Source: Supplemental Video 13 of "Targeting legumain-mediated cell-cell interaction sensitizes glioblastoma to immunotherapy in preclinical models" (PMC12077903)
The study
The authors ask what the protease legumain (LGMN), made by tumour-associated macrophages, does in macrophages and in glioblastoma cells, using cultured cells, patient single-cell data and mouse tumour models.

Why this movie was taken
It belongs to a set of three (Videos 13-15) comparing human THP1 macrophages carrying a control shRNA (shC) with cells carrying shRNAs against LGMN. From the listing order this one is probably the shC control, but neither the caption nor a label in the frames confirms it. Cells sit in a 96-well plate in an Incucyte live imager, a single field with no fluorescent marker described. Coloured circles and lines are an overlay, apparently cell detections and tracks from the TrackMate software; colours run from blue at left to red at right, and the paper does not say what they encode. By the methods, images are 15 min apart for 24 h, which fits the 97 frames. No clock or scale bar is shown.

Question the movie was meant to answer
How do individual macrophages move in this condition, and how fast, for comparison with the other two movies?

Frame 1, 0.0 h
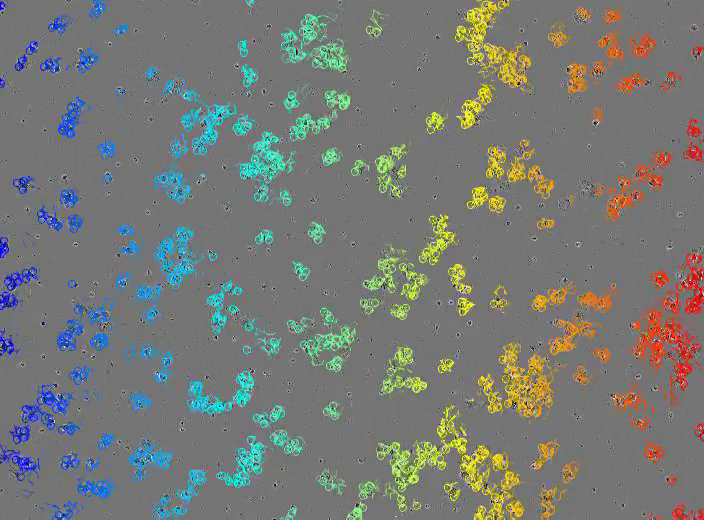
Human THP1 macrophages, derived from a monocytic leukaemia line, are resting on the plastic of a culture well, where they can crawl by pushing out actin-rich protrusions, gripping the substrate through integrins and retracting the rear by myosin contraction. Legumain is mainly a lysosomal protease that cuts after asparagine; in other systems it also activates proteases such as pro-MMP2 and can act outside the cell, so losing it could plausibly alter adhesion or matrix remodelling and hence motility. These cells probably carry the control shRNA and would then set the baseline speed and path shape, though nothing in the frame confirms that.

At the start the macrophages sit mostly in small groups and a few large aggregates, separated by bare plastic. Such clumping is common in THP1 cultures, probably through cell–cell adhesion or uneven seeding, so many cells may be held by neighbours while loners are freer to roam. The cells have had no recorded time to move, yet track lines are already drawn, so these probably include later positions; most stay close to their groups, hinting at local wandering. Track colour follows position across the well, not evident speed, and crowded circles may not each mark one cell.

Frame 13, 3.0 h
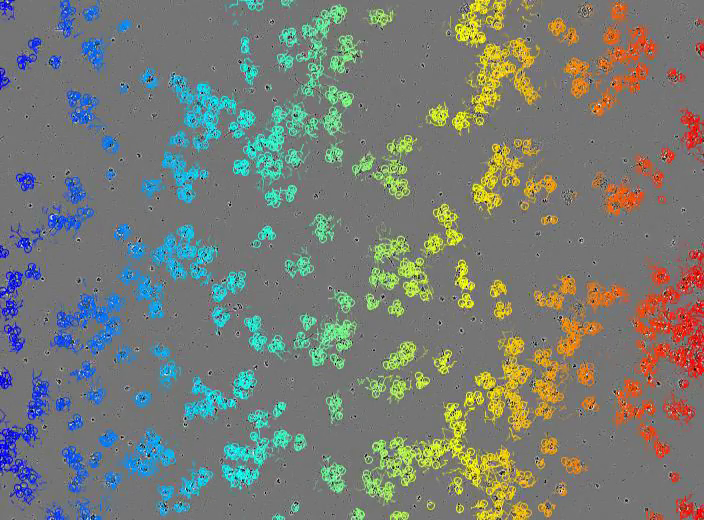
The macrophages crawl locally and take up more of the plastic, with no shared direction; the marked area grows from about 17% to 25% of the field, mostly right beside cells already there. The dense aggregate in the lower right half of the well opens up mostly within the first 1 to 1.5 h, leaving bare plastic between its members. The one at the right margin also spreads out, and the upper central aggregate stretches toward the group below it. Random crawling out of a crowded patch, perhaps with cells pulling away after contact, would explain the loosening without a chemoattractant. Spreading or changing detections could also widen the coverage, and no division can be resolved.

Most isolated macrophages still overlap their starting place after 3 h, so being free of neighbours does not by itself make them roam. Firm integrin adhesion or frequent turning could hold them there.

Unmarked granular bodies are about as large as a cluster of three or four circles, so some "small groups" are probably single spread macrophages detected several times, and circle-to-circle jumps could inflate apparent speed.

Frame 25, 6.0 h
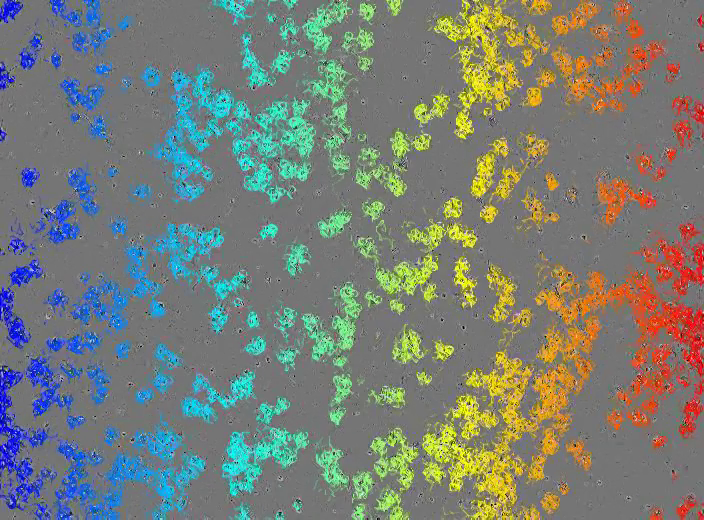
The macrophages keep crawling locally, but some neighbouring groups now join instead of only loosening. On the right, cells from the central group and the large marginal aggregate close the gap between them. A thin dark strand, possibly a stretched cell or long protrusion, spans it at 4.5–5.0 h, and by 6.0 h a continuous bridge of detections links the groups. The bare plastic just below stays mostly open, so this is a local meeting, not a general advance. Random crawling plus adhesion on contact could produce it, as could a short-range attractant. Either way, this weakens my suggestion that contact mainly drives cells apart.

Most isolated macrophages still overlap their places, so the population remains mixed. Across the well the marked area keeps rising, from about 25% to 32%, but it cannot separate spreading from proliferation. At 4.5 h the cells and the loose specks between them all jump the same way, by more than a circle's width, and are back by 4.8 h. Unconnected macrophages would not do this, so the imaged field shifted; it would add a false fast step to every track.

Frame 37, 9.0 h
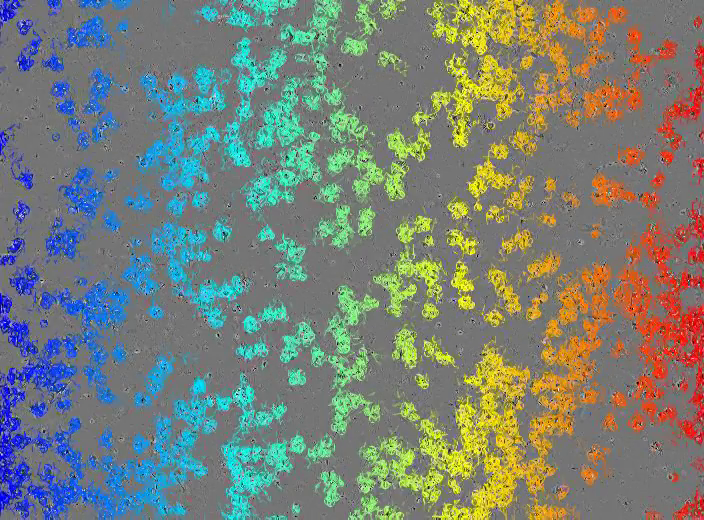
The macrophages continue to rearrange locally, and the newest junction lasts only a few hours. The bridge that joined the two right-hand groups thins from about 7.0 h, and by 9.0 h a narrow strip of bare plastic separates most of it, so any hold between these cells was probably weak or reversible. Meanwhile the dense upper central aggregate breaks into smaller groups with plastic between them, most clearly after 8.0 h. Repeated protrusion, brief attachment and rear retraction would explain both without a shared attractant. Even so, the marked area rises from about 32% to 39%, so cells or their detections occupy more new plastic than they leave.

In the open centre, the larger body and a small one below it barely leave their places, while the neighbour beside them elongates by 8.5–9.0 h, so firmly anchored cells still change shape.

At 7.5 h all cells and specks shift together and return at 7.8 h; at 8.0 h they shift again, this time diagonally, and settle by about 8.5 h. Both are field shifts, the second shared with the two companion wells, and would inflate speeds.

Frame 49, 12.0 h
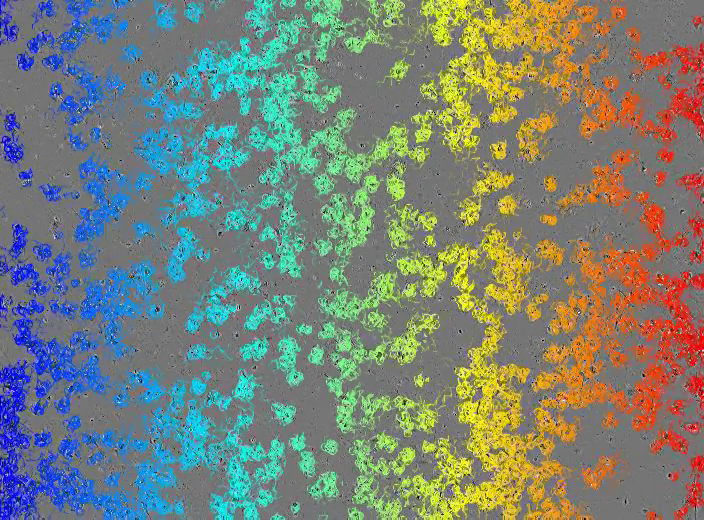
The macrophages keep remodelling their groups locally, opening and closing gaps without a shared direction. At the top of the left half, scattered clusters join into a more continuous diagonal band from about 10.5 h, while just below it a compact group thins into a narrow, elongated one and bare plastic opens beside it. Right of centre, cells reach upward from the large lower aggregate and form a narrow chain to the group above by 11.5–12.0 h. The strip between the two right-hand groups also largely fills again by 12.0 h.

This renewed contact fits reversible adhesion between randomly crawling cells; a weak, short-range attractant remains possible. Several isolated macrophages in the centre and right of centre still hold their places, so firm substrate anchorage or frequent turning probably persists in part of the population. Most cells near these gaps shift only short distances, so groups can change markedly without fast or long-range migration. Gains outweigh losses, and the marked area rises from about 39% to 46%; the rise cannot be read as proliferation. A small jump of every cell together at 9.5 h is another field shift, not migration.

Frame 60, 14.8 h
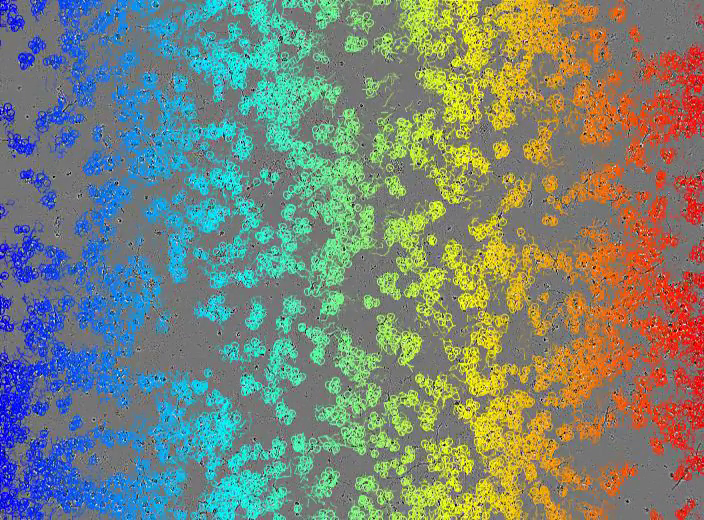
The macrophages keep remodelling their groups, and opposite changes occur side by side. Left of centre, a diagonal group breaks up gradually from about 13.0 h. Some members join a loose row above while the rest stay in separate clusters below, and by 14.8 h a strip of bare plastic lies between them. The narrow, elongated group beside this strip barely moves. Higher in the left half, neighbouring groups fill their gaps and become more continuous. Independent crawling with reversible adhesion explains both better than one shared attractant.

Right of centre, the chain formed earlier persists and thickens, and the plastic between it and the large right-hand aggregate narrows, so some contacts last for hours while others do not. Several loners above the chain still hold their places, probably through firm anchorage or frequent turning.

Across the field, filling outpaces opening: the marked area rises from about 46% to 56%, among the faster gains so far. Spreading cells or altered detection could explain that without division. Fine dark threads among the cells may be long protrusions.

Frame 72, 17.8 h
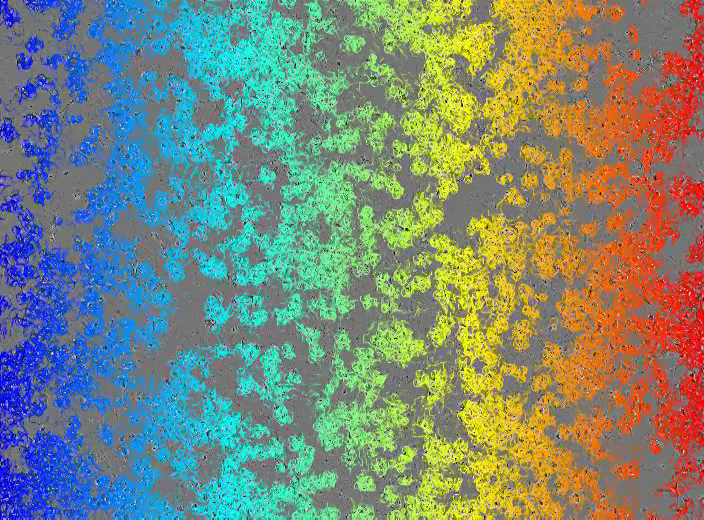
The macrophages keep exchanging neighbours locally while the population fills more of the plastic, the marked area rising from about 56% to 66%. Right of centre, a short string of cells hangs from the upper group into an enclosed pocket of bare plastic. It comes away by about 15.8 h and remains as a few small clusters, yet the pocket narrows instead of widening, because cells on its left and below move or spread inward. Just above, a compact cluster stretches into a diagonal row from 15.2 h and approaches the right-hand cells by 16.8 h. Detachment and closing so near each other fit independent crawling with reversible contacts better than one shared attractant. The loner beside this row and another below it hardly move, so firm anchorage or frequent turning probably still limits some cells.

Left of centre, groups also gradually fill the plastic between them. Coverage builds gradually across the interval, including near the upper right corner, without an abrupt jump, so a burst of arriving or dividing cells is not needed. Slow spreading, crawling or growing detection remain possible.

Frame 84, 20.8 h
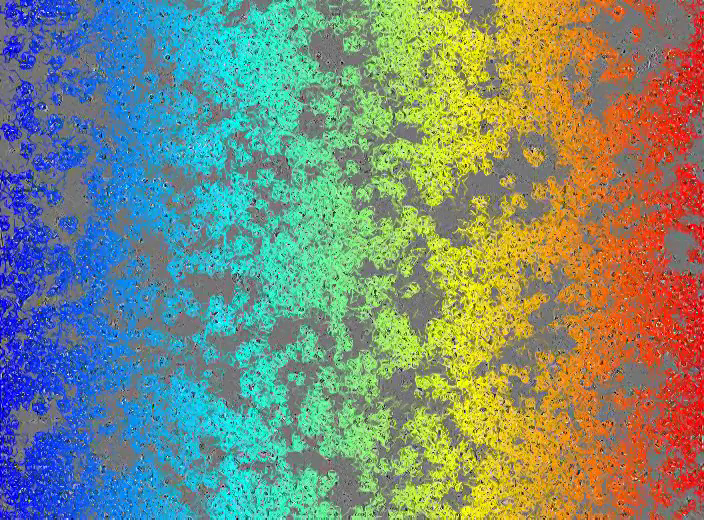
The macrophages close many of the gaps between groups, most clearly in the centre, where clusters around the middle aggregate merge into a nearly continuous patch. Marked coverage there climbs from about 63% to 82% over the whole three hours, so local crawling or spreading, with contacts retained, probably contributes. Division cannot be resolved, and THP1 cells largely stop entering S phase if differentiated with PMA (PMC7347797). All cells jump together at 19.5 h, by more than two circle widths, return at 19.8 h, and shift again at 20.2 h. These field shifts smear tracks into the bare strip below the patch, which is why it seems nearly filled at 20.2 h and partly reopens by 20.8 h. They would add false fast steps to measured speeds.

Filling is not universal. Near the lower left corner, cells separate around a small gap at 18.8 h that widens by 20.8 h. Right of centre, several scattered cells give way to bare plastic from about 19.2 h, leaving a loner isolated while the right-hand aggregate stays dense. Opposite local outcomes again favour independent crawling with reversible adhesion over a single shared attractant, and that loner remains probably firmly anchored.

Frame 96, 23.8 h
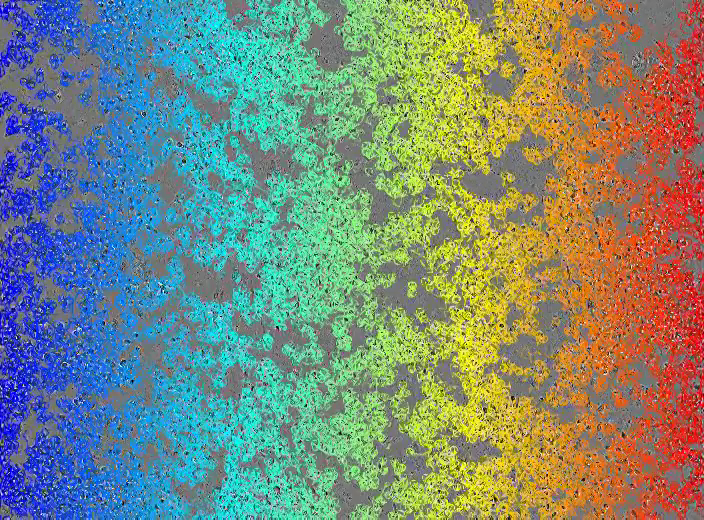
The macrophages still trade places locally to the end, but the population has nearly stopped gaining ground: the marked area stays at about 77–80% of the field, so new occupation and vacating now nearly balance. Cells neither collapse into one sheet nor move off together. Crowding could limit further spreading, or the detections may be saturating. The central patch stays largely intact for three more hours, so its contacts can last. Its right edge nevertheless recedes: cells beside the open pocket draw away from about 21.8 h, and the bare plastic extends toward the patch by 23.8 h. A cell in that pocket hardly moves, so it is isolated by its neighbours' departure, and firm anchorage or frequent turning probably holds it.

Elsewhere cells close gaps. At the right margin, the aggregate gradually fills a hole, faster after 22.8 h. Local crawling or spreading with reversible adhesion fits both outcomes, without a shared attractant.

From about 22.5 h, dark and bright specks increase among the cells across the well. Rounding or dying cells would do this, but so would a focus change or thinner track lines, and the companion wells show it too, so I would not read it as damage.

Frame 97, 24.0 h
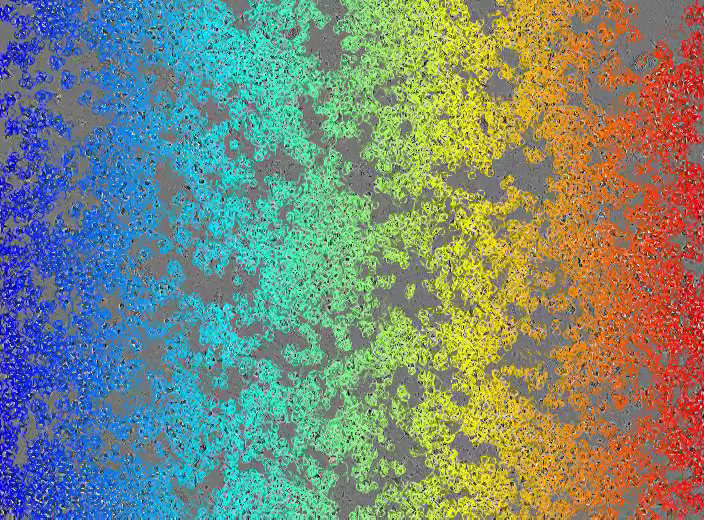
Over this last 15-minute step the macrophages largely hold their arrangement: the main groups, the dense central patch and most stretches of bare plastic persist. Gains and losses of marked area are equal, each about 6% of the field, as in the step before, so the plateau continues. Left of centre, cells bordering two gaps shift by about a body width or less, while a small cell inside the upper gap stays in place. Such small edge changes could be protrusion and rear retraction, but one interval cannot separate them from changed detection, so I would not call them new contacts or departures.

This step is no quieter than the ones just before it, and it fits slow, local rearrangement, in which layouts change over hours through many small displacements. One caution: the short-range wandering is inferred from group outlines and a few loners, so cells travelling unseen within dense patches, or exchanging places there, cannot be excluded.

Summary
Human THP1 macrophages can crawl by extending actin-rich protrusions, gripping the plastic through integrins and retracting the rear. None of this machinery is labelled, so it is inferred from other work. At 0 h the cells lie in scattered groups with much bare plastic. Over the first 3 h dense aggregates loosen. The two right-hand groups then join by 6.0 h, partly separate by 9.0 h and largely rejoin by 12.0 h. From 13.0 to 17.8 h some groups break up while neighbours merge. A central patch closes gradually between about 17.8 and 20.8 h and largely persists to 24.0 h, though its right edge recedes. A few isolated cells hold their places for hours. Independent crawling with reversible adhesion probably explains these opposite local changes, with no shared direction.

The largest change is the rise in marked area, from about 17% of the field at 0 h to 46% at 12.0 h and 77% at 20.8 h, after which it stays near 77–80%. New marks mostly appear beside existing ones. Spreading, settling, division or extra detections could each contribute, and the movie cannot separate them.

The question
The movie answers only partly. Group outlines suggest slow, undirected, short-range movement: gaps open and close over hours, several loners stay put, and 44 of 51 isolated marked bodies still overlap their starting place after 3 h. Cells could still travel unseen inside dense patches, so this describes visible edges and loners, not every macrophage.

Speed is not answered. There is no scale bar, overlay colour follows position, and circles may mark one cell several times. The whole imaged field also jumps and returns at 4.5, 7.5, 8.0, 9.5, 19.5 and 20.2 h, by up to more than two circle widths, which would add false fast steps unless corrected. Nothing in the frames confirms the shC condition. The two companion movies show a similar gain in marked area, about 60% of the field by 20.8 h, and the same late plateau, so none of that points to legumain; any effect on speed needs shift-corrected tracks from all three.

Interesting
First, marked area rises about 4.6-fold by 20.8 h and then stalls. Division alone would need more than two doublings in that time, and PMA-differentiated THP1 cells largely stop entering S phase (PMC7347797), so spreading, late settling or finer detection probably account for much of it. I am confident of the rise but not of its cause. A nuclear label with EdU, plus cell outlines segmented from raw images, would separate these.

Second, some loners barely move for hours, even as neighbours leave around 21.8–23.8 h. They may be more firmly adherent or more differentiated, though they could also be dying. My confidence is moderate. Single-cell tracking with a viability dye, then staining for paxillin and CD11b, would test this.

Third, some contacts reverse within hours while the central patch lasts. Adhesion may strengthen with crowding or contact time, but the patch could persist because its cells have little room to leave. My confidence is low. Sparsely labelled cells at several densities, with and without beta-2 integrin or ICAM-1 blockade, would measure contact lifetimes.

